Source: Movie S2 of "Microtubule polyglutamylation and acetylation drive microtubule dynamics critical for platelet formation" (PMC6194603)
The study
The authors use a Chinese hamster ovary (CHO) cell line as a stand-in for megakaryocytes, the blood platelet precursors, which are hard to grow and manipulate. They study how microtubules and their chemical modifications relate to cell shape.

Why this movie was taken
It is part of the basic description of the cell model. The cells ("D723H Cells" label) express human-type platelet integrin αIIbβ3 carrying the D723H mutation in β3, which makes this fibrinogen receptor partially active. Cells were seeded on a fibrinogen-coated surface; no drug is mentioned. A companion movie shows cells with the wild-type integrin. Single panel, modulation contrast (transmitted light, grey relief image), no fluorescent marker. One image every 6 min; the printed clock (h:min:s) runs from 00:00:00 to 07:54:00. Scale bar 25 µm. The image occupies only the centre of a black frame.

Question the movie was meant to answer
How do the shape and behaviour of these cells change, if at all, over several hours on fibrinogen?

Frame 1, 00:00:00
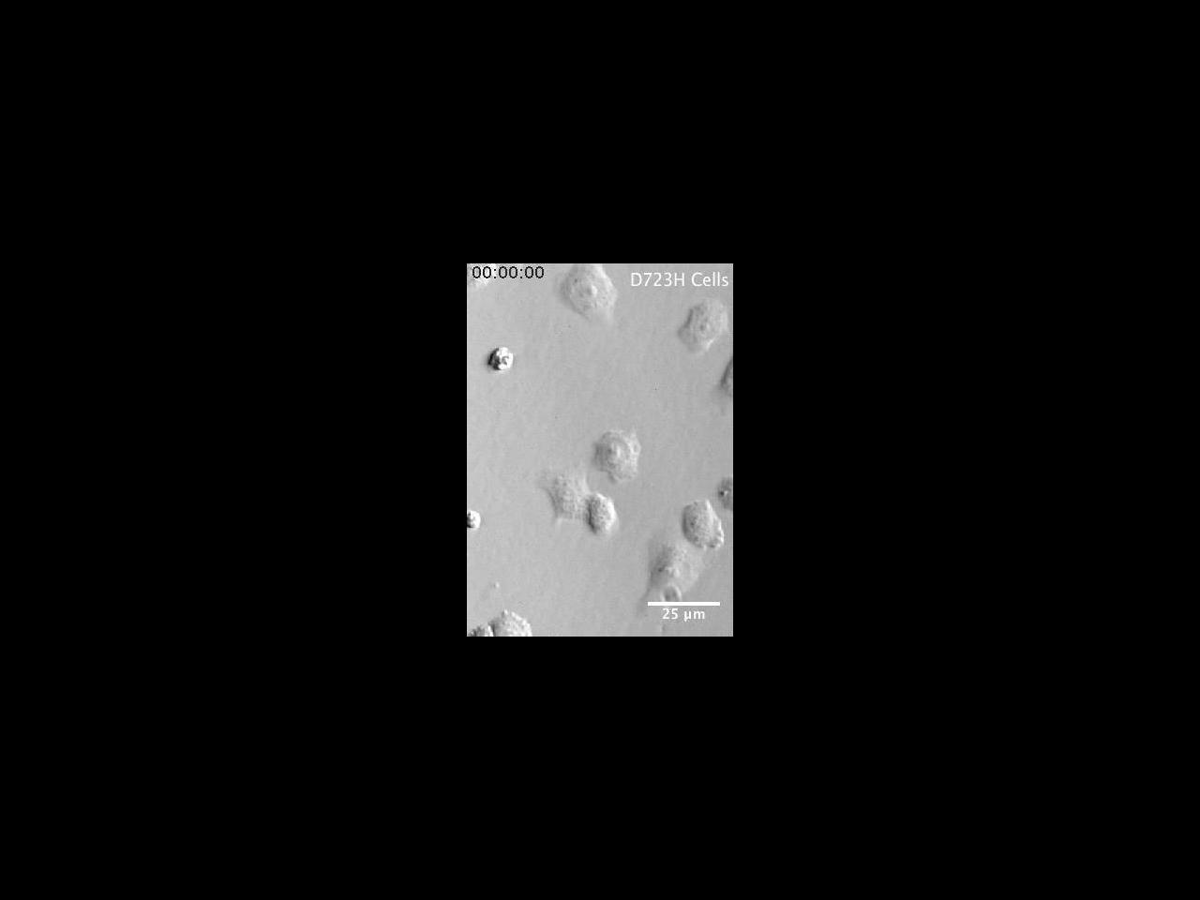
These CHO cells grip a fibrinogen coat through the human platelet receptor αIIbβ3. From other work, a salt bridge between the αIIb and β3 tails, involving β3 D723, helps hold this integrin in its low-affinity state. D723H weakens that clasp, so the receptor is partly active without an agonist. Once bound to fibrinogen, integrins cluster, recruit talin and kindlin, and signal inward to actin, Rho GTPases and microtubules. Megakaryocytes use microtubules to drive out long proplatelets, so the movie asks whether sustained signalling from this leaky receptor reshapes a cell that normally makes none.

At clock zero, the cells are attached but unevenly spread. Several have flattened into thin, low-relief sheets around a thicker centre with the nucleus, so adhesion and actin-driven spreading are already under way; how long after seeding is unknown. Others, including two beside flatter neighbours, remain thicker and more compact, one with a knobbly margin that probably reflects ruffling or small blebs. Two small, highly refractile round cells are barely spread and may be poorly attached or dying. Some flat cells have pointed corners or short tapered edges, but none carries a long, thin, proplatelet-like extension. This is the baseline for later changes.

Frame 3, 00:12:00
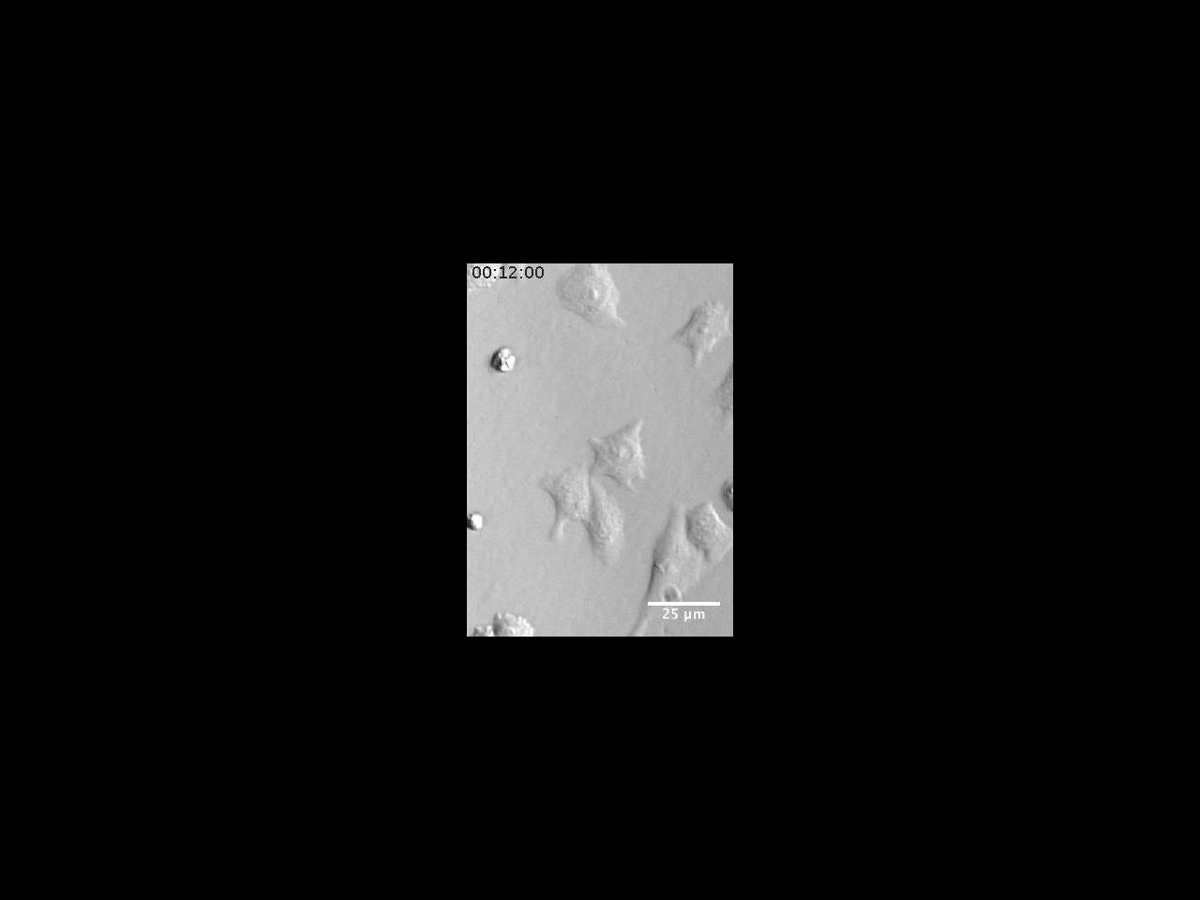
The cells are moving from rounded spreading to polarised, angular shapes within 12 minutes. The central cell, which had a scalloped, rounded margin, now has several sharp corners with concave edges between them. This suggests its tips are held or advancing at integrin adhesions while actomyosin tension draws in the margin between. The upper right cell and the flat cell of the lower left pair also push tapered processes several micrometres beyond their earlier outlines.

The compact member of that pair flattens mostly in the first 6 minutes, then lengthens to about twice its original length. The other compact cell loses its knobbly edge and gains a thin, angular sheet, so both were probably late spreaders. Beside it, the flat cell becomes spindle-like, its already faint tail now distinct and leaving the field.

Actin assembly could account for this speed; microtubules may stabilise the processes, but neither is visible here. The two refractile cells stay round, and the knobbly pair at lower left barely spreads, so the response is not uniform.

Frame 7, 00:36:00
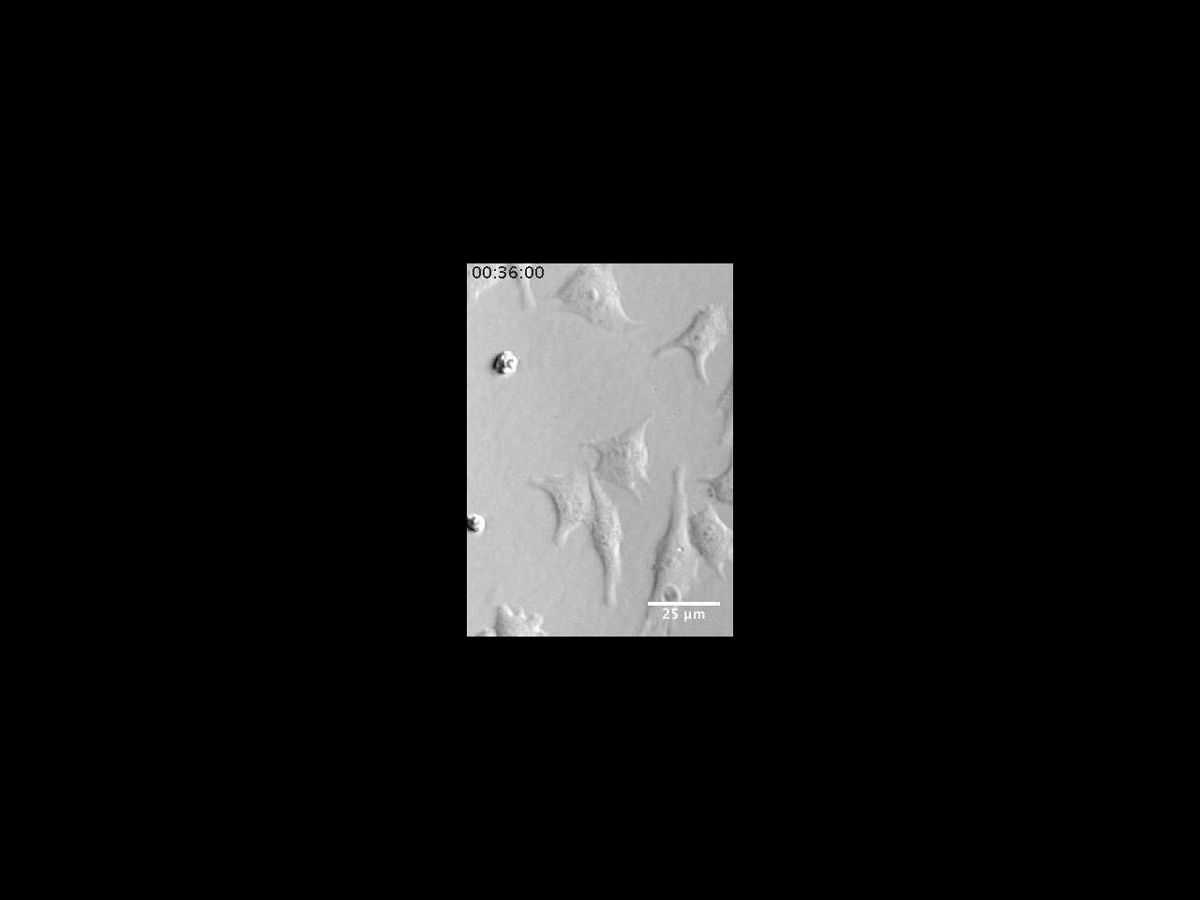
The cells are now extending true processes: tips advance while the flanks behind them narrow, so sheets become shafts. The spindle cell's upper end gains about 14 µm in 24 minutes, fastest between 18 and 30 minutes (about 0.7 µm/min), and narrows to a blunt shaft 3–4 µm wide. The elongated cell of the central left pair extends a tail about 14 µm as its body slims, and the upper right cell draws its two corners into tapered arms. Probably integrin adhesions anchor the tips, actin or microtubules push them, and actomyosin pulls in the flanks. The average, about 0.6 µm/min, fits either motor of extension; in megakaryocytes, dynein-driven sliding of microtubule bundles first pushes out broad pseudopodia, which then narrow and elongate (PMC7589885). These shafts carry no beads, so they are not yet proplatelet-like.

Late cells join in: a compact cell at the right edge flattens, then puts out a fine point, and the larger cell of the knobbly lower-left pair, previously barely spreading, sprouts short blunt lobes. The two refractile cells stay round.

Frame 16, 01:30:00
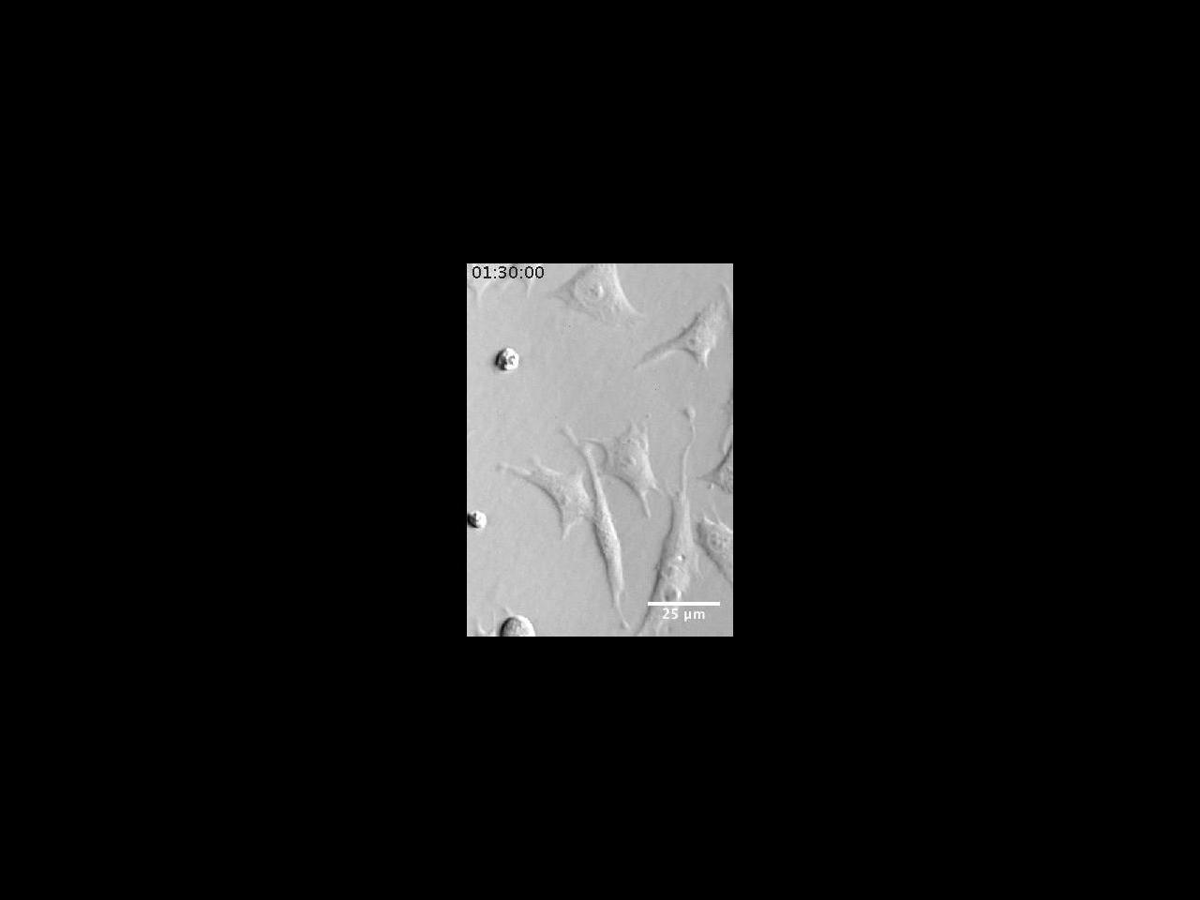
The spindle cell now has the movie's first proplatelet-like extension: a shaft 1–2 µm wide, about 30 µm long, ending in a swelling about 4 µm across. Its tip advances about 20 µm in 54 minutes, over a third of that in the first 12, then slows before quickening again after 01:18. Narrowing behind a broad tip suggests stretching and cytoplasmic thinning as well as growth. Microtubule sliding is a candidate, as in megakaryocytes, but a crawling tip pulling out its stalk would look similar.

Other processes compete. The upper right cell lengthens one arm by about 8 µm and shortens the other, while the left flat cell and the elongated cell extend knobbed or finely tapered ends. The central cell withdraws its long upper corner by 48 minutes, leaving a speck, probably adherent membrane, at its former tip.

At lower left, the larger cell of the pair spreads, then from 01:06 draws in and becomes a smooth sphere trailing a thin fibre, probably mitotic rounding, though detachment remains possible. Its small partner flattens at the edge of the field, where only thin upright spikes remain.

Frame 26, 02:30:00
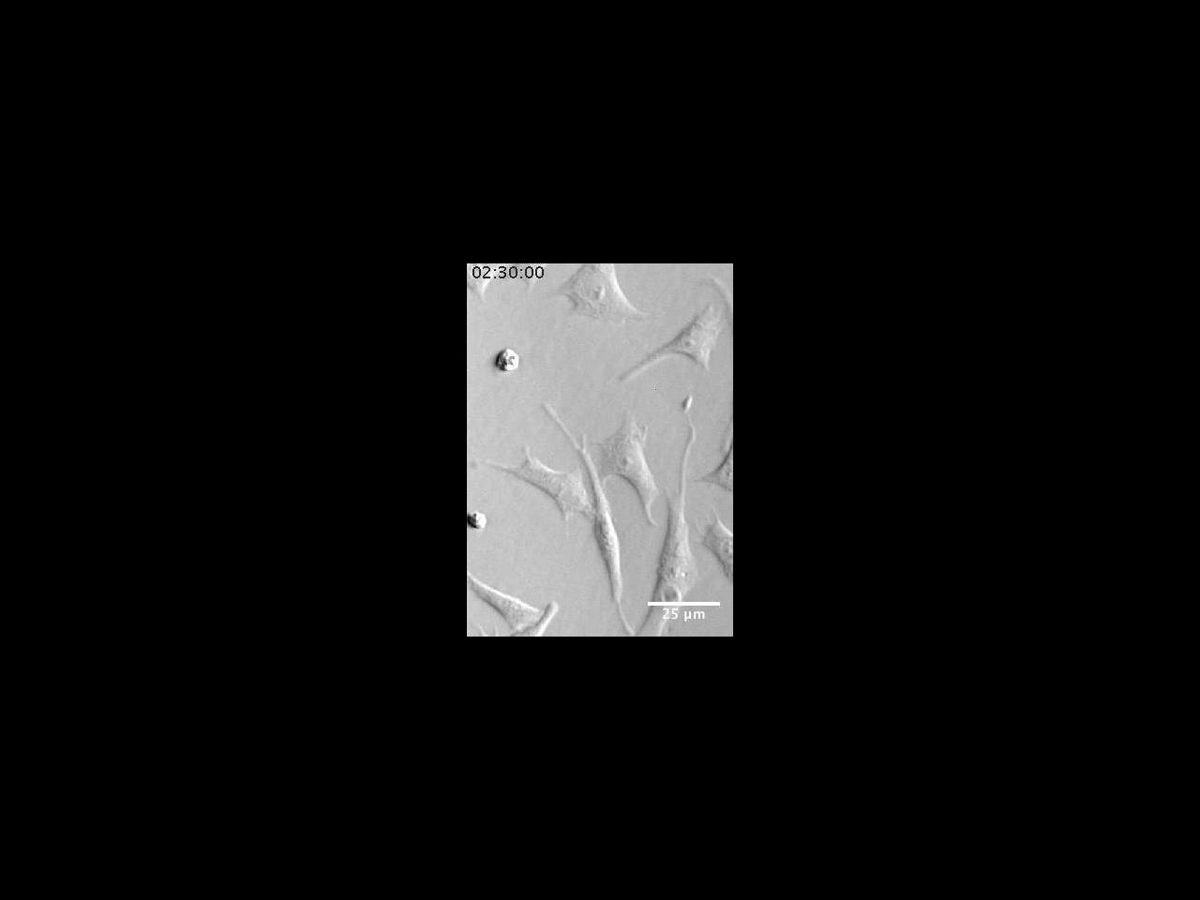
The system is now mostly maintaining and redistributing processes. The spindle cell's proplatelet-like tip gains only about 3–4 µm in the hour, while its swelling becomes smaller, sharper-edged and more refractile above a very thin neck. The tip has probably thickened and lifted as it lost spread contact, making a crawling tip a less likely puller. A stable shaft fits microtubule support but does not prove it.

Growth shifts elsewhere: the elongated cell's upper knob is drawn into a shaft, advancing about 11 µm and leaving a side spur near where it touched the central cell, whose own arm there withdraws. The upper right cell's arm lengthens by about 7 µm, while one corner of the left flat cell shrinks to a thread, probably a retraction fibre.

The lower-left sphere narrows toward the field's edge at 01:36, then re-spreads into a long taper by 02:12, so it was not dying. From about 02:06 a blunt lobe emerges beside it, set off by a sharp boundary. Rounding for about half an hour followed by two adjoining bodies favours division, but any furrow would lie at or beyond the edge, so a neighbour moving in remains possible.

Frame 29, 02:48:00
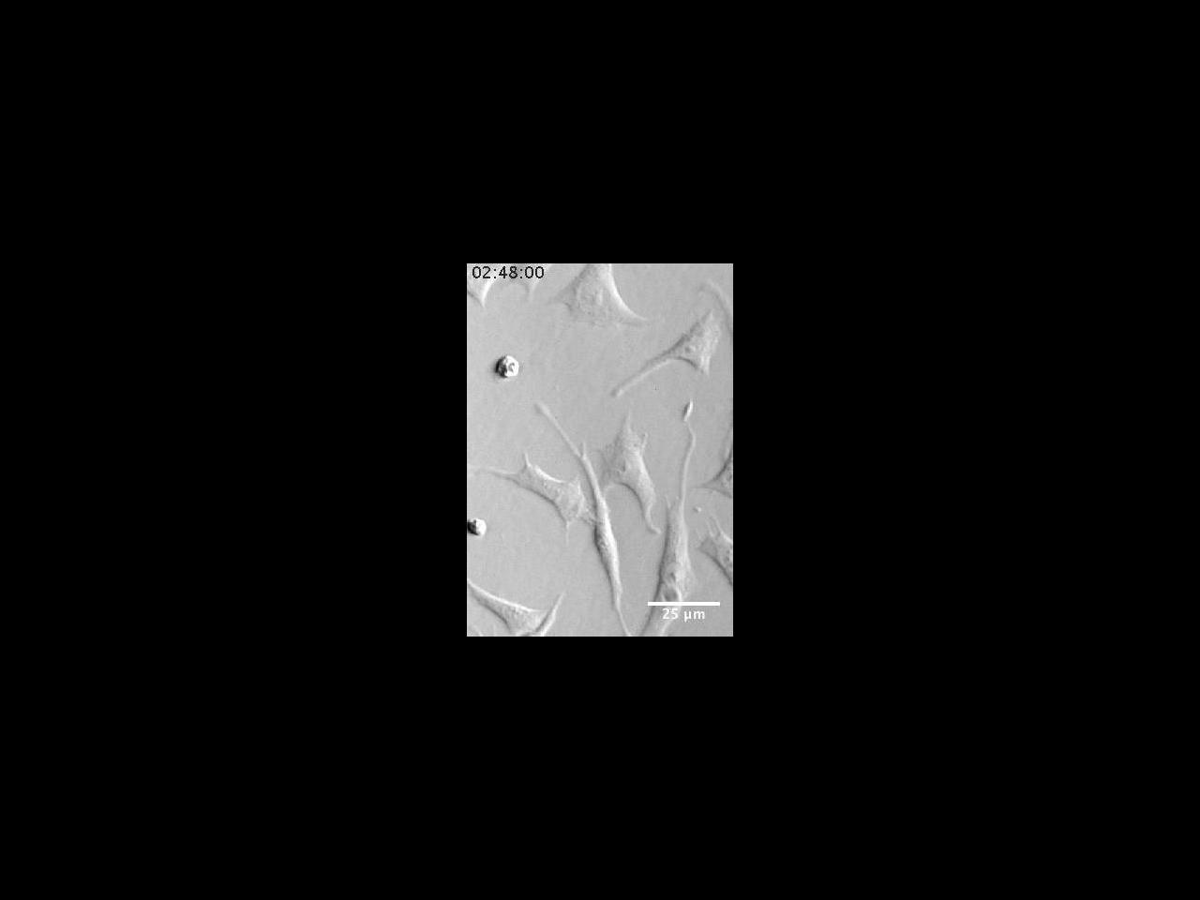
The cells keep redistributing their processes, with slow growth at several tips while the proplatelet-like shaft holds its length. After allowing for a field shift, the spindle cell's tip advances less than 1 µm in 18 minutes. Its swelling lengthens into a slimmer, pointed body, so material in it is being reshaped without pushing the tip outward. The cell body below narrows, which fits continued flank contraction.

The elongated cell and the upper right cell each extend their arms by about 3.5 µm (0.2 µm/min), and both arms now end in slight knobs. The central cell draws its upper corner into a sharper point, probably as its margin retracts between adhesions.

The fastest change is at lower left: the blunt lobe becomes a sharp taper between 02:36 and 02:42 and gains about 6 µm overall. The boundary at its base persists, so it behaves as a separate cell, possibly a sister of the re-spread one.

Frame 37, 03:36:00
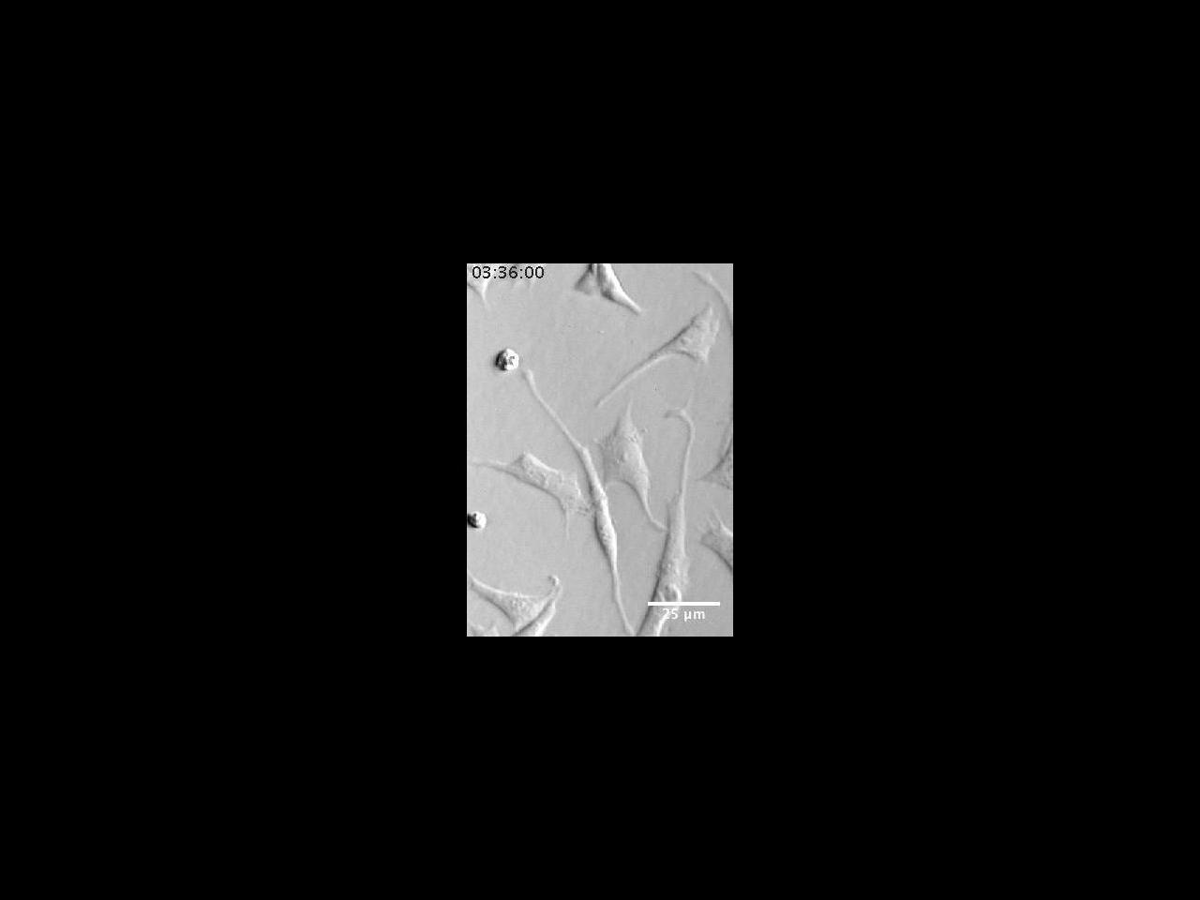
The cells are lengthening several arms slowly while the proplatelet-like extension changes direction at its end. After allowing for a field shift, the spindle cell's shaft holds its length up to the neck. A side branch buds there by 03:24–03:30; by 03:36 it hooks out about 7 µm, while the swelling has collapsed to a thread reaching its old tip position. Its contents probably drained back and a new adhesive front formed. That thread suggests the tip was still anchored, so traction by it remains possible. Megakaryocyte proplatelets also bend and branch, but one hook does not prove the same mechanism.

The elongated cell's knobbed arm advances about 10 µm and absorbs its spur; the upper right cell's advances about 9 µm, both near 0.2 µm/min. The central cell's lower tail reaches the spindle cell's flank by about 03:24 and stays there, a cell-to-cell contact that could anchor it. At lower left, a taper acquires a refractile knob between 03:06 and 03:12.

The flat top cell changes in two steps. Its nuclear outline and nucleolus fade between 02:48 and 03:00 while it is still spread; after 03:18 it contracts and thickens abruptly. Early mitotic rounding would give this order, but loss of nuclear relief as the cell thickens, followed by strong retraction, would too.

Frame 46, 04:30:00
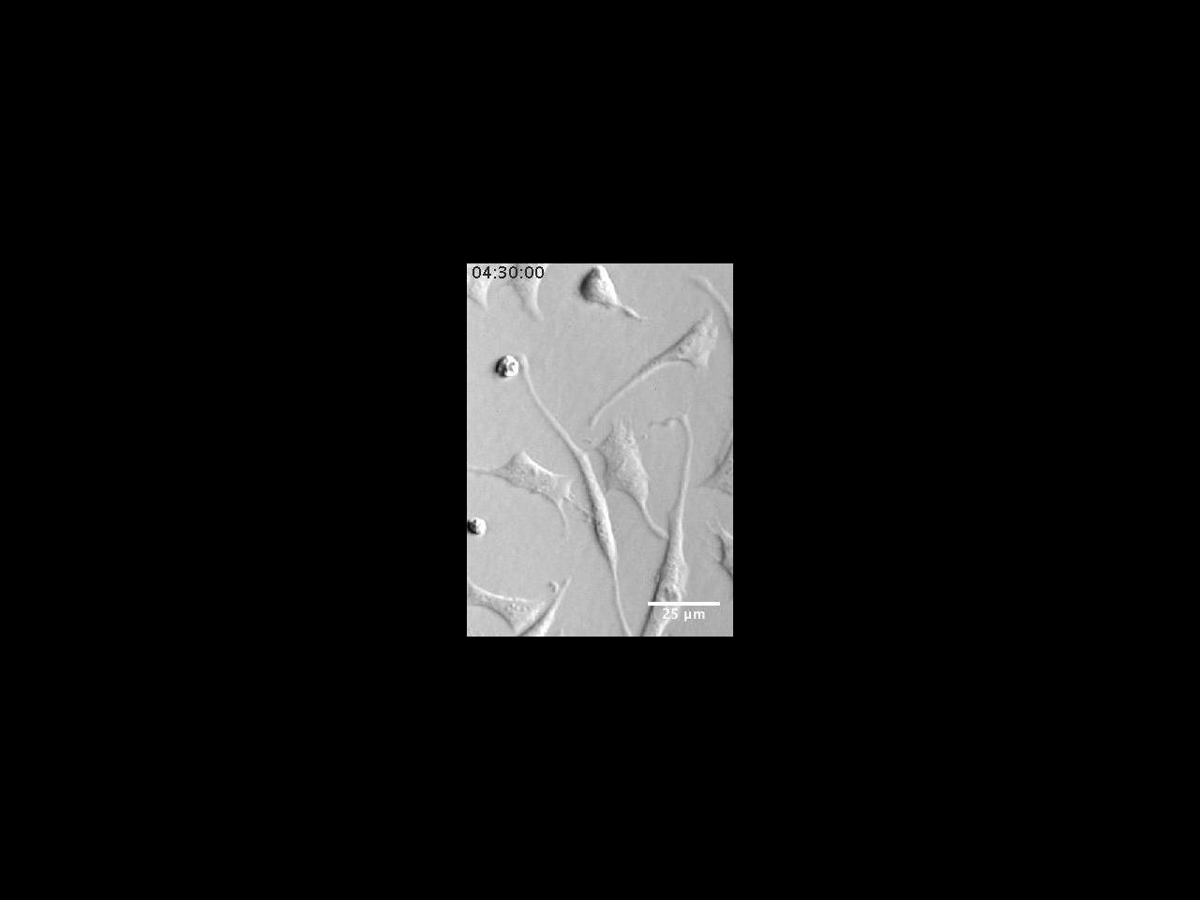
The cells keep lengthening established arms while withdrawing other margins. After allowing for field drift, the elongated cell's upper arm gains about 7–8 µm, over half of it between 04:12 and 04:24, passing close to a round refractile cell before stalling. The upper right cell's arm adds about 5 µm. The spindle cell's shaft holds its length while its hook extends about 6 µm, thins and keeps a small swelling: the movie's most bead-like feature, though uneven thinning of a dragged process could also produce it.

The left flat cell retreats from its elongated neighbour, leaving fine strands. Its thread, which I called a retraction fibre, thickens into a curved process with a nearly fixed tip, so cytoplasm probably refills an anchored fibre. The central cell's point gives way to a spiky edge.

At lower left, the taper advances past the knob, which stays behind; it was shed material or debris, not a stable tip. The top cell becomes a smooth teardrop with an anchored tail but shows no division, so mitosis remains unproven.

